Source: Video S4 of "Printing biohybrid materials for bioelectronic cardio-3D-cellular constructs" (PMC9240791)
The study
The authors 3D bioprint hydrogels of decellularized extracellular matrix, with or without multiwalled carbon nanotubes (MWCNTs) as a conductive filler, carrying human pluripotent stem cell-derived cardiomyocytes (hPSC-CMs, REBL-PAT line), and test how the material and electrical stimulation affect the cells.

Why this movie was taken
It is one of four conditions (with or without MWCNTs, with or without stimulation) filmed to assess contractility. Here the cells are in decellularized bovine bone matrix (bECM) with 1 mg/mL MWCNTs, after stimulation for 2 h per day for 5 days (square wave, 2 V to −2 V, 1 Hz). Whether stimulation is on during filming is not clearly stated; the paper calls the measured behaviour autonomous. Single greyscale panel, probably transmitted light; no fluorescent marker is mentioned. Such videos were analysed from pixel-intensity changes between frames. Frame interval and scale are not given. The cross-and-dropper shape in the first frame is probably a screen cursor.

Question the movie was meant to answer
Do the cells in this construct show contractile movement and, if so, where, how often and how regularly?

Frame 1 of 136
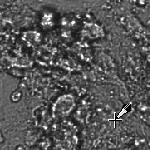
The human stem cell-derived cardiomyocytes here sit in a gel of decellularized bone matrix, probably rich in collagen, to which carbon nanotubes add conductive paths. Cardiomyocytes of this kind are known to be immature and often fire by themselves: pacemaker currents and calcium leaking from internal stores bring the membrane to threshold, calcium enters through L-type channels and releases more from the sarcoplasmic reticulum, and troponin lets myosin pull on actin. Gap junctions pass the beat to neighbours, while the matrix resists and transmits the pull. The experiment asks whether five days of paced stimulation in the conductive gel leave cells that contract, and whether they do so together and regularly.

In this frame the cells and matrix form a dense, uneven mass, thick enough to scatter light into bright and dark patches. Below it lies a rounded body with a bright rim, perhaps a cell, small cluster or vesicle, and a small rounded cell or particle sits apart at the edge of the clear gel. Without a label, I cannot separate cardiomyocytes from matrix, debris or nanotube clumps, and no striations are resolved. One still cannot show the contraction phase; beating would appear as a repeated, reversible shift of the mass, with neighbours pulled along.

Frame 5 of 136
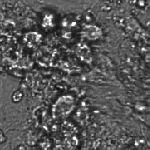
The cardiomyocytes appear to shorten abruptly for the first time, after four frames with no visible movement. Between frames 4 and 5, the gel and cells beside the dense mass are drawn toward it and smear into streaks along the direction of pull, so this movement was probably fast for the camera. The isolated rounded body on the opposite side shifts inward too, and the upper clusters move slightly down, while the rim-bright body and the material below it barely move. Opposing shifts argue against stage drift and fit an active contraction, with more passive parts carried along by the matrix.

Underneath, an action potential has probably released calcium and engaged myosin, but neither is visible here. The broad movement could come from coupled cells firing together or from a smaller contractile group tugging the shared gel. Relaxation has yet to be seen, and one event gives no rate; nor can it show whether the trigger was spontaneous or paced.

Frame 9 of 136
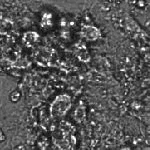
The cardiomyocytes hold and complete their first contraction here. After frame 5 the granular gel keeps travelling toward the dense mass and the rim-bright body, and is farthest in near frame 8, displaced by about a third of the rim-bright body's width. By frame 9 its far side has only just begun to slip back. Calcium is therefore probably still raised and cross-bridges still cycling, though neither is visible.

The gel close to the rim-bright body moves much less than the granules beyond it, so the strip between them is being squeezed. Shortening cells may lie in that strip, or cells around it may be pressing it together.

The isolated body reverses, from inward at frame 5 to slightly outward at frame 9, and the rim-bright body shifts the same way, toward the clear edge. With the gel still fully drawn in, this is better read as a later part of the contraction than as relaxation: the whole sheet is now being tugged toward that edge. Cells that fire later, or force spreading slowly through a viscoelastic matrix, could each cause the delay.

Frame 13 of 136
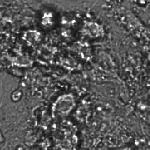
The construct relaxes and recoils. The granular gel travels back away from the dense mass, gaining speed to frames 11 and 12 and slowing by frame 13, when almost all of its inward shift has been undone. This takes longer than the abrupt pull into frame 5, as expected if calcium reuptake and cross-bridge detachment set the pace and the strained matrix then springs back.

The rim-bright body turns back a little later, from frame 10, over less than half the distance. The isolated body returns from its outward position, so the tissue is deforming rather than drifting as one piece. The upper rounded cell loses its ring outline as it returns, more likely by tilting out of focus than by shortening.

The upper clusters do not simply return: they swing upward slightly past their resting place, and around frame 12 nearly the whole field lies a little upward. A soft gel is normally too damped to overshoot by inertia, so tissue on that side is probably still pulling after the rest has let go. Uneven relaxation among coupled cells would do this. No beat rate can be given yet.

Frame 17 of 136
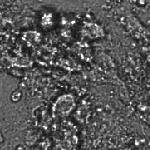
The construct settles and then rests between beats. The granular gel covers the last small part of its return and the upper clusters sink back from their overshoot, mostly by frame 15. From frame 16 to 17 cells and gel hardly move, and they lie where they did before the first pull. Granules on the far side look crisper because their motion has stopped, not because cells changed shape.

The decelerating tail suggests passive, viscoelastic recoil rather than fresh shortening, since a second twitch would have to reverse again. In such immature cardiomyocytes, very weak inward-rectifier potassium current is known to leave the resting membrane depolarized and favour spontaneous firing (PMC4315032), so calcium may be low and pacemaking under way here, unseen. With no second abrupt pull since frame 5, rate and regularity remain unknown.

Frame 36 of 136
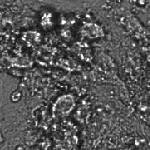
The cardiomyocytes contract a second time and relax, so the first pull was part of a repeating beat. The tissue is at rest at frame 20 and the gel is pulled in abruptly at frame 22, 17 frames after the first pull. It is farthest in near frame 24 and has begun to return by frame 27, when the rim-bright body lies farthest toward the clear edge. By frame 30 most of the displacement is gone; a slight upward overshoot remains and fades by about frame 33. The arrangement then matches frame 17, which suggests largely elastic recoil with little lasting change in the matrix.

The upper rounded cell regains its ring during the pull and loses it again on relaxation, so the beat probably tilts or lifts it through focus. The order of movements also repeats: gel inward, then the sheet toward the clear edge, then upward. A repeatable order points to a fixed pattern of activation or force transmission rather than chance.

Underneath, another calcium release and reuptake cycle probably drove the movement. Two beats cannot establish regularity, and similar timing could arise from spontaneous firing or pacing.

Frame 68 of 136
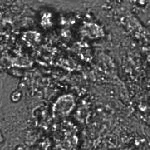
The cardiomyocytes beat twice in this interval, with pulls at frames 39 and 55, and the construct ends arranged almost exactly as it was at frame 36. With the earlier pulls at frames 5 and 22, the beats are now spaced 17, 17 and 16 frames apart, a regular rhythm. Both pulls move the granular gel by nearly the same distance as before, about a third of the rim-bright body's width, so each excitation probably recruits the same cells to the same degree.

In the second beat the right-hand part of the dense mass and the granular gel are drawn inward within two or three frames, while the isolated body first edges inward to meet them. The return is slower, mostly complete by frames 64–66. That asymmetry fits rapid, excitation-triggered calcium release followed by slower reuptake, cross-bridge detachment and matrix recoil, none directly visible.

The upper rounded cell again shows its ring during the pull and loses it on relaxation. A few repeated images make single-frame timing uncertain, and without a frame interval there is no rate in hertz. A steady rhythm fits either a stable pacemaker or external pacing. No lasting creep of the matrix is evident.

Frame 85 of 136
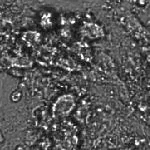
The cardiomyocytes complete another contraction and relaxation and are resting again by frame 85, with cells and gel almost exactly where they lay at frame 68. The beat starts at frame 71, about 16 frames after the last, so the rhythm stays regular. Frame 71 catches its first stage: upper clusters, dense mass and rim-bright body all shift slightly downward together before the granular gel is drawn in at frame 72. The first tension may therefore come from tissue beyond the visible field, or from a neighbouring region that fires slightly earlier.

The gel is farthest in near frames 73–74, about half recoiled by frame 77, nearly home by frame 79 and settled by about frame 82. During the pull, granules farther from the rim-bright body move toward it more than those beside it, and the body itself moves less. The strip of gel between them is therefore compressed, rather than carried along as one block. Shortening cells could lie within it, or neighbouring groups could be squeezing it.

The upper cell's ring reappears again, so the same parts probably respond on each beat. Full recovery suggests that calcium clearance, though unseen, keeps up with this rhythm; spontaneous and paced firing remain indistinguishable.

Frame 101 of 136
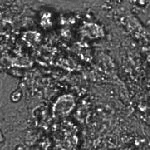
The cardiomyocytes beat once more and return to rest, with cells and gel lying at frame 101 almost exactly as at frame 85. The pull appears at frame 87, 16 frames after the last onset, and the granular gel is farthest in near frame 89. It is still held at frame 91, about half recoiled by frame 93 and settled by about frame 98, again relaxing more slowly than it shortened. The extent of the pull matches earlier beats, so contraction is neither fading nor building.

The clusters on the gel side of the dense mass move inward and down, while those farther inside move much less, and the upper cell's ring again comes and goes. The rim-bright body is farthest toward the clear edge near frame 92, when the gel is already returning. Delayed force transmission through a viscoelastic matrix could explain this lag, as could later activation of nearby cells; the movement alone cannot separate them. The repeatable recovery probably reflects calcium cycling that keeps pace, without showing whether firing is spontaneous or paced.

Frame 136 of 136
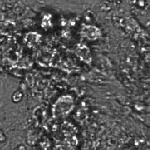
The cardiomyocytes complete two more beats and start another as the movie ends. The first begins with a small field-wide shift at frame 103 and pulls the granular gel in by frame 105; the next pulls at frame 120, and the last begins at frame 135 and is streaking the gel at frame 136. These onsets lie about 16–17 frames apart, the same spacing as before, so the rhythm stays regular to the end. Pacing or a stable pacemaker could produce it.

In the middle beat the pull peaks near frame 122, and recoil lasts until about frame 130, consistent with calcium being released quickly and cleared more slowly. The isolated body first moves inward, then outward past its resting place. The rim-bright body barely moves at onset but lies toward the clear edge from frames 122 to 126, while the gel is contracted or only starting to return. Delayed matrix transmission or later-firing cells could explain this.

Contraction is clear and the largest movement is in the granular gel, but the strongest shortening lies in the strip between that gel and the rim-bright body. Its source cells remain unidentified.

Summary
The cardiomyocytes in this bone-matrix and nanotube gel beat throughout the movie. Steep pulls come near frames 5, 22, 39, 55, 72, 87, 105 and 120, with a ninth under way at frame 136. Each pull develops over two to four frames, holds for a few more and recoils more slowly, so the tissue is quiet for roughly the last third of each cycle. In cardiomyocytes generally, an action potential releases calcium quickly and myosin pulls on actin; slower calcium reuptake then allows relaxation. The observed asymmetry fits this, although matrix recoil also contributes and neither voltage nor calcium is visible.

The granular gel is drawn inward by about a third of the rim-bright body's width, almost equally on every full beat. The rim-bright and isolated bodies shift toward the clear edge later, while the gel is still drawn in. Cells and gel return to the same places at rest, so the matrix stores and returns the strain with no measurable creep.

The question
Yes, the construct contracts. Displacement is largest in the granular gel, but much of that gel is carried along together; the strongest compression is in the strip between it and the rim-bright body, and movement extends through the dense mass. Which cells generate it is unclear, because shared matrix carries passive parts along and some pull seems to come from outside the view.

Eight full cycles average 16.4 frames. First movements are about 16–17 frames apart, a spread no larger than the one-frame timing error from repeated or skipped images, so the rhythm is regular with no missed beat. Without a frame interval there is no rate in hertz. The companion movies, taken in file order, differ: the two unstimulated constructs show small, irregular movement, and the stimulated gel without nanotubes beats regularly about every 29–33 frames. That fits a benefit of stimulation, but these are single fields of view. The movie answers contraction and regularity clearly and source only roughly. It cannot separate spontaneous from paced firing or prove what stimulation or nanotubes contributed.

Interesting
1. Every full beat moves the tissue in the same order: the field first shifts slightly downward, the gel is then pulled in, the sheet moves toward the clear edge, and finally nearly everything swings upward past rest. A damped gel should not overshoot by itself, so several groups, some outside the view, may fire or relax in turn. Slow, viscoelastic force transmission is the alternative for the delays. The sequence is fairly certain, its cause is not. Wide-field calcium imaging with displacement mapping, before and after blocking gap junctions, would test it.

2. This construct beats about twice as often, per frame, as the stimulated gel without nanotubes. Nanotubes might help excitation spread or set a faster pacemaker; if both were being paced during filming, the slower one might be answering only every second pulse. Unequal frame rates could also explain it, so confidence is low. Timestamped movies of several constructs, with stimulation switched on and off, would decide.

3. The upper rounded cell shows a ring outline during pulls and loses it at rest. It probably tilts or moves through focus, meaning the beat has a depth component that a single-plane intensity analysis could misjudge. Confidence is moderate. Volumetric imaging with a membrane dye and a sarcomere reporter would measure this and show whether the cell itself shortens.

